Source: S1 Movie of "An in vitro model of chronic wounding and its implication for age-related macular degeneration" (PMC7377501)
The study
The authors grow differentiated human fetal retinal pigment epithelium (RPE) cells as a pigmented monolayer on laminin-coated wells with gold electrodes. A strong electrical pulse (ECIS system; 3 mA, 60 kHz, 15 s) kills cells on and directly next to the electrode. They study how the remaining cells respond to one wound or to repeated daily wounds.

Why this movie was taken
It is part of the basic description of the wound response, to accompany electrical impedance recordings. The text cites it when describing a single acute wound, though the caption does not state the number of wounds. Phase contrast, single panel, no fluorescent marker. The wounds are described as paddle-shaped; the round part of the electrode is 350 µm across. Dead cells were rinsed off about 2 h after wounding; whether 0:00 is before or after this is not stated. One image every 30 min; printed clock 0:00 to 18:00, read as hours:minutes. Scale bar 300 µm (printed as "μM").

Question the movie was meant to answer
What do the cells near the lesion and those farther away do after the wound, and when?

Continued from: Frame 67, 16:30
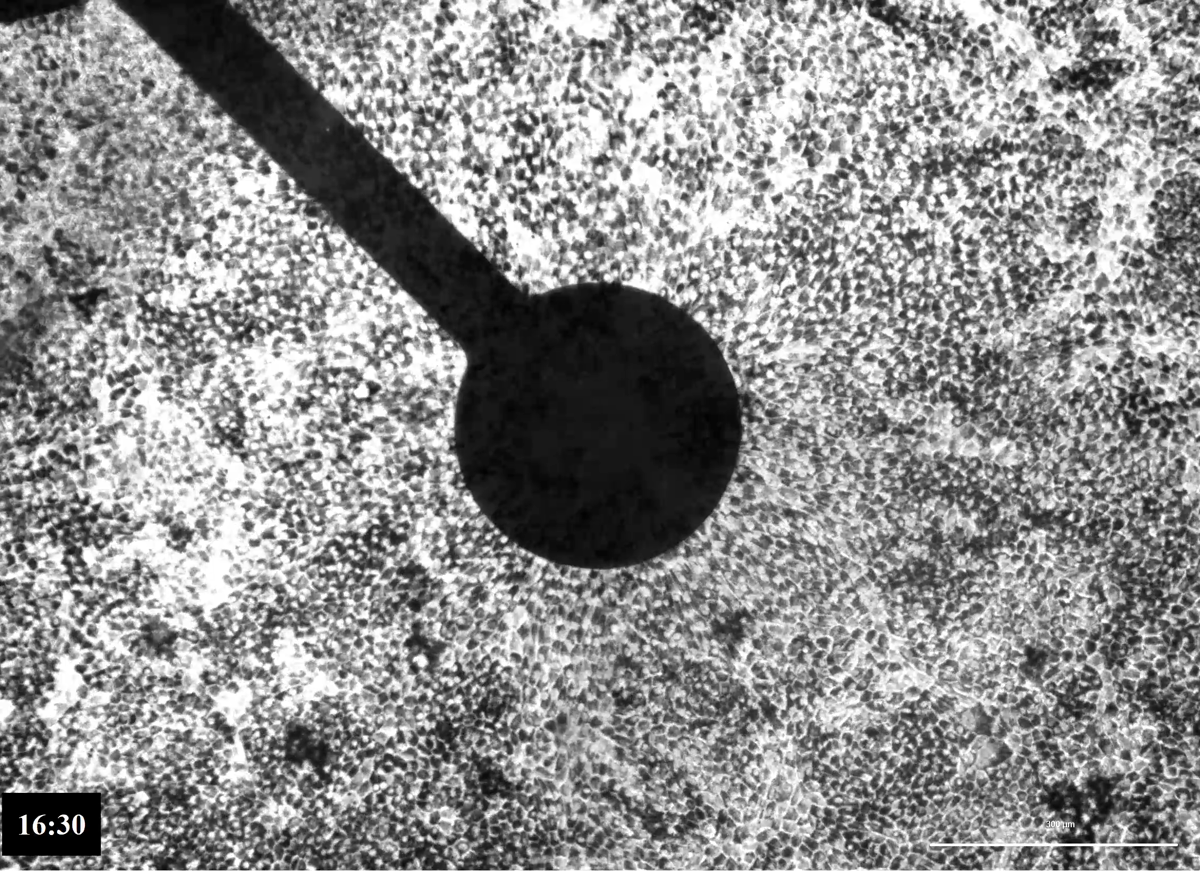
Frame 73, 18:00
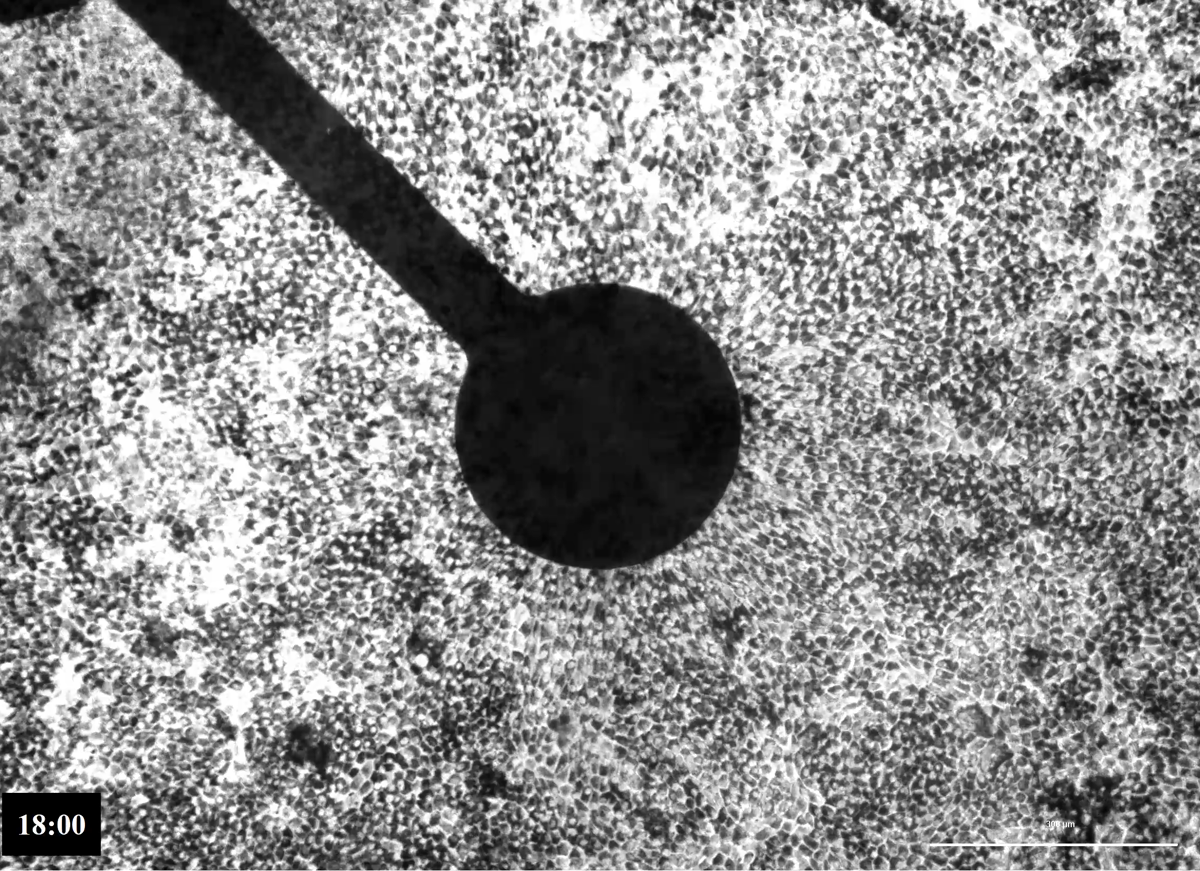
The RPE sheet is still filling the disc, and the collar around it is still moving. Mottling, presumably melanin in arriving cells, now lies well inside the 100 µm mark on most sides and surrounds a patch-poor centre probably less than about 100 µm across. Complete closure and its timing cannot be read, because compression blurs this faint detail and melanin-poor cells could already be there.

Rows just outside the rim creep at about 2–2.5 µm/h, while those 40–120 µm back still come in at 3–4 µm/h. Cells to the lower right remain elongated toward the disc, so the easing of tension is at best partial. Residual traction could maintain that shape, or the cells may be slow to repack.

Over 18 h inward movement is graded: about 65 µm for cells that began 80–110 µm from the rim, 35 µm at 140–170 µm, 15–25 µm at 170–240 µm, 10 µm near 260 µm, and little beyond 300 µm. Cells only now reaching the rim began roughly 60–80 µm from it, just 15–35 µm behind the original edge. So few rows have crossed that the cells on the gold, unless many divided, must be spread over about twice their former area. That fits repair by spreading and migration of attached, pigmented cells. I see no clear mitotic rounding, though 30-minute sampling could miss divisions. Barrier recovery still needs impedance data.

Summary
The retinal pigment epithelium is a polarised, melanin-rich sheet whose tight junctions form the outer blood-retina barrier. After local cell death, its survivors closed ground as a connected front. At 0:00 a bare margin, about 30 µm wide on the left of the disc and 45–55 µm elsewhere, was bordered by compact cobblestones. The front advanced unevenly by 2:30, with pale lamella-like protrusions on the right and lower right, covered most of the exposed matrix by 5:00 and the rest by about 7:00–7:30. Dark patches, probably melanin in arriving cells and faintly visible through the thin gold, then moved over the electrode: stalk fronts appeared to meet near the disc by 12:00 and farther up by 14:00, and a ring on the disc deepened to 70–110 µm by 14:00, leaving a patch-poor centre probably under 100 µm across at 18:00. Inward movement spread backward row by row. Tissue at the rim had slowed by 16:30, while rows behind kept coming.

Spreading and migration of attached neighbours probably did most of the work, driven by actin protrusions, perhaps with cable contraction. The movie shows neither molecules nor junctions, and final closure over the disc remains unproven.

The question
The movie answers this largely for cells outside the electrode. Those at the edge advance within 2:30 and cover the matrix by about 7:30. Cells farther back follow in order: inward motion starts at about 1:00 for cells 80–110 µm from the rim, 2:30 at 110–140 µm, 3:30 at 140–170 µm, 5:00 at 170–200 µm and 7:30 at 240–280 µm. By 18:00 they have moved about 65, 50, 35, 25 and 10 µm. Beyond about 300 µm the sheet keeps its place and cobblestone form.

It does not show when the wound on the gold closes, because the metal hides all but pigment. Nor can it exclude divisions missed by 30-minute sampling, or show barrier recovery. Whether this was a first wound is also unstated.

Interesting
1. Recruitment travels backward at very roughly 30 µm/h for the first hours, beginning before the matrix is closed and continuing after it. Similar backward waves are known in other wounded monolayers (PMC4109844). I am confident of the order, unsure of the cause: pulling through junctions, or each row crawling into freed space. Traction-force microscopy, laser cuts and Rac or myosin inhibition could separate them.

2. Cells left of the disc move in as far as those on the right, yet radial elongation is clear only to the right, upper right and lower right. The left side may yield by neighbour exchange or general spreading, but saturation there could hide shape. Confidence is low to moderate. Membrane-labelled replicates with segmented cell shapes, mapped against starting density, would test it.

3. Only a strip some 15–35 µm deep behind the original edge seems to have crossed the rim by 18:00, yet pigment covers most of the disc. The cells on the gold must have spread about twofold, or some divided, while keeping visible pigment. I am fairly confident of the small supply, less of the area they cover. Tracking labelled cells on transparent electrodes, with EdU and staining for RPE65 and ZO-1, would show whether spreading, division and identity change together.

